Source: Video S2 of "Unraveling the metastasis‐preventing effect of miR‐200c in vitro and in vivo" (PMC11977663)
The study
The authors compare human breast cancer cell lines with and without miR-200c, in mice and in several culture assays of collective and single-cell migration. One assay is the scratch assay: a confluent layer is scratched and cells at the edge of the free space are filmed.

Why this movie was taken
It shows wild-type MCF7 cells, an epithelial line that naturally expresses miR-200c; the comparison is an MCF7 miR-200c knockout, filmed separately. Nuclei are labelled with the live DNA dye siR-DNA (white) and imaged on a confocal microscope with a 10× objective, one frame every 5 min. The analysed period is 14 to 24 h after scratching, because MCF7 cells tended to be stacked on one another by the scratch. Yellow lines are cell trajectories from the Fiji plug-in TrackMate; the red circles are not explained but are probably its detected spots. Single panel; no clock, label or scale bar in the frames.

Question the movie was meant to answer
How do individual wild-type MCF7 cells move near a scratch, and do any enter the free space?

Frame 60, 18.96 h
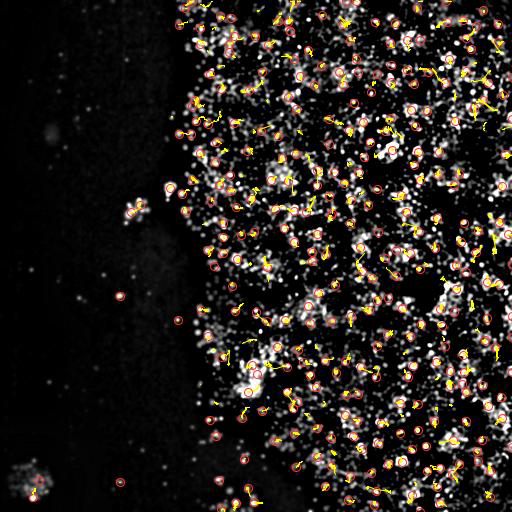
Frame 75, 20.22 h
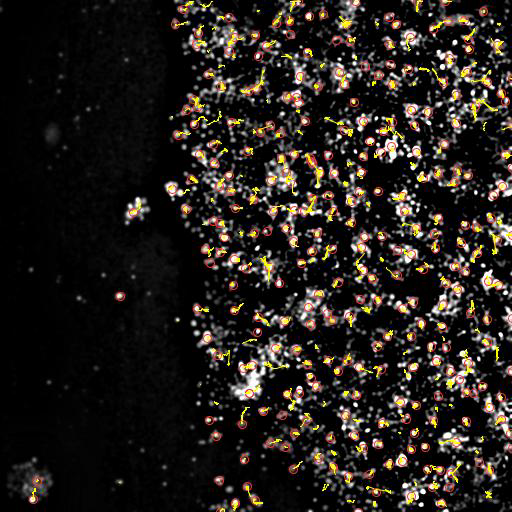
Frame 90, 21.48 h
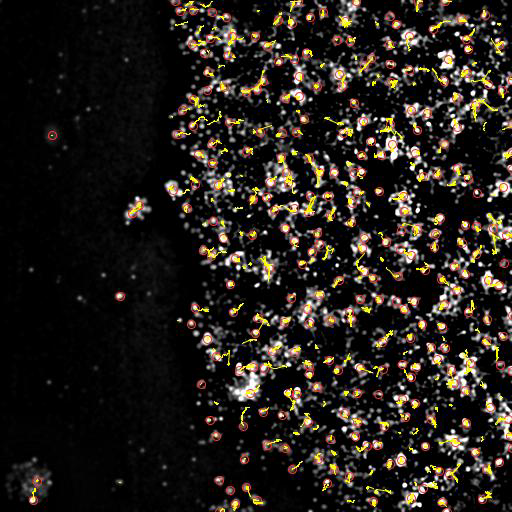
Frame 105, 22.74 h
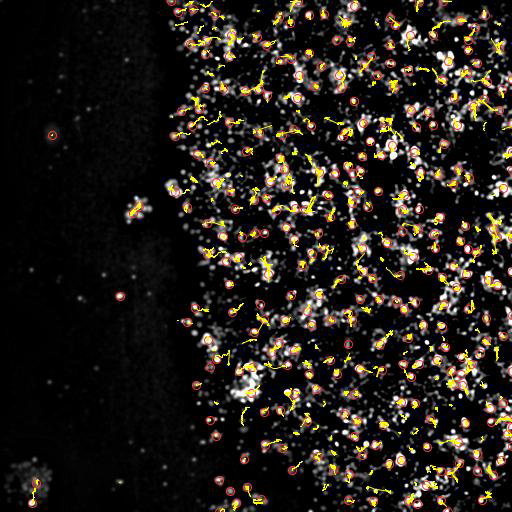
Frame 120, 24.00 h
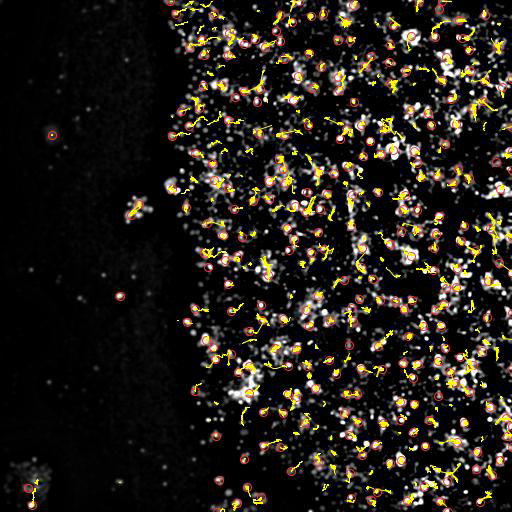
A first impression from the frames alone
Small bodies that were still for hours are drawn toward the sheet before the edge nucleus reaches them. Seen: at least three small siR-DNA-positive bodies that had not moved for hours begin to move toward the sheet while the nearest edge nucleus is still about two to nearly three nuclear diameters away. The middle-margin body shifts by about half a diameter, and its signal later merges with the nucleus. Known: lamellipodia have rearward actin flow, and epithelial cells can engulf dead neighbours. Inference: wild-type MCF7 edge cells may reach far ahead of their nuclei and transport or engulf dead remnants, so part of the wound-edge activity could be clearance. A nuclear readout would then underestimate how far the cells have spread.

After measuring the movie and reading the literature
Three small bodies drift toward wound-edge cells
In one movie, 3 of 15 inspected DNA-stained specks near a scratched breast-cancer cell layer sat still for about five to seven hours and then slid toward the layer while the nearest visible nucleus was still about 20 micrometres away, whereas 10 stayed put and 2 were unclear; what moved them was not seen.

What cannot be tested comes first: no channel shows the cell body, so contact, pulling and engulfment are all inferred. The motion itself is real. Of 15 small bodies near the wild-type MCF7 sheet with usable tracks, 3 stayed fixed for about five to seven hours and then moved sheetward, 10 stayed, and 2 were unclear, one of them shifting outward.

The middle body holds position to about 0.1 px, starts near frame 83 (20.9 h) and has moved 5.5 px by frame 104, with the nearest nuclear border 12.6-14 px away at the start. The upper faint body starts just after frame 59 with that border 11.6 px away. A satellite of the upper circled body moves about 9 px inward while its partner, 4 px away, stays. At about 1.55 µm per pixel, motion begins about 17-23 µm from a nucleus.

Specks far from cells hardly shift in ten hours, and flow would not move one of two neighbours. The simplest account is that an edge cell touches the body and draws it in. The pace, about 4-12 µm per hour, is slow for lamellipodial actin flow, so the first reader's mechanism is not favoured. A retracting live fragment or a pre-existing tether remains possible. Most near-sheet bodies did not move, perhaps because they stick more firmly, but I measured the distance to an approaching nucleus only for the movers.

Engulfment is not shown: the middle body and nucleus become inseparable and the summed signal does not clearly fall.

A widening dark zone beside the sheet looks like a spreading cell front. I give it no weight. Its border passed the two measured bodies about 10 and 20-30 frames before they moved, the images were filtered, isolated bodies have haloes, and the less processed knockout movie shows no step there. Simulated filtering did not explain the widening, so its nature is open.

The effect repeated in 0 of 3 other movies, two independent fields. The knockout body that met the sheet did not move, and no cleanly tracked body came close enough in the other wild-type field.

Fig. S3B shows this field only at 14 and 24 h, and the passages I read do not mention the bodies. Astrocytes gather corpses beside a scratch, MCF-7 cells engulf dead MCF-7 cells, and MCF7 cells clear beads. What is left is three events in one field: a probable small instance of known behaviour.

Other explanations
1. The moving bodies are fragments or small nuclei of living or dying cells that retract or crawl back: 0.20. For: the middle body is as bright as a nucleus and was circled by TrackMate; no membrane channel. Against: 3.4-4.4 px versus 4.9 px nuclei, motionless to about 0.1 px for hours, one-way motion.
2. A pre-existing tether (matrix, DNA strand, retraction fibre) pulled taut: 0.10. For: selective and slow; explains why only some bodies move. Against: edge nuclei were advancing outward as the middle and upper bodies came in; no strand seen.
3. Drift, flow, focus or tracking artefact: below 0.05. Against: far specks fixed, partner fixed, motion visible in the frames.

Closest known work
PMC3312890 (opened, passages), the nearest: after a scratch in mouse neural cultures, astrocyte processes adhere to dead cells, gather them toward the cell body and engulf them. Same: inward gathering of corpses beside a scratch, in time lapse. Differs: astrocytes, visible processes, ingestion shown by electron microscopy. Left as new: only that 3 small bodies in one MCF7 field move inward ahead of an edge nucleus; no new mechanism.
PMC9818278 (opened, passages): MCF-7 engulf hyperthermia-killed MCF-7, 1.5% +/- 0.6%. Differs: co-culture without a wound edge, no pulling.
PMC2195451 (opened, passages): MCF7 hardly migrate and clear a small bead-free zone; bead removal depends on attachment. Differs: 340 nm beads, end-point tracks.
PMC6695441 (opened, passages): non-professional phagocytosis in 21 normal tissue cell lines.
PMC3791455 (abstract only): macrophages lift off surface-bound bacteria.

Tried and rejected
(a) The dark zone as the cell front: the haze texture is fixed (early/late r 0.91), but filtering, haloes, no step in S3, and a border that passed the bodies well before they moved make it unusable. Simulated filtering of S3 did not reproduce the haze, so that check was inconclusive. My first version said the border passed at about onset; the band measurements in a check do not support that.
(b) Automatic lists of near-edge bodies: contaminated by live nuclei and one run crashed; (29,168), a faint seed that moved mostly along the edge, is not counted.
(c) Signal loss as digestion: none.
(d) Wild type versus knockout: too few encounters.

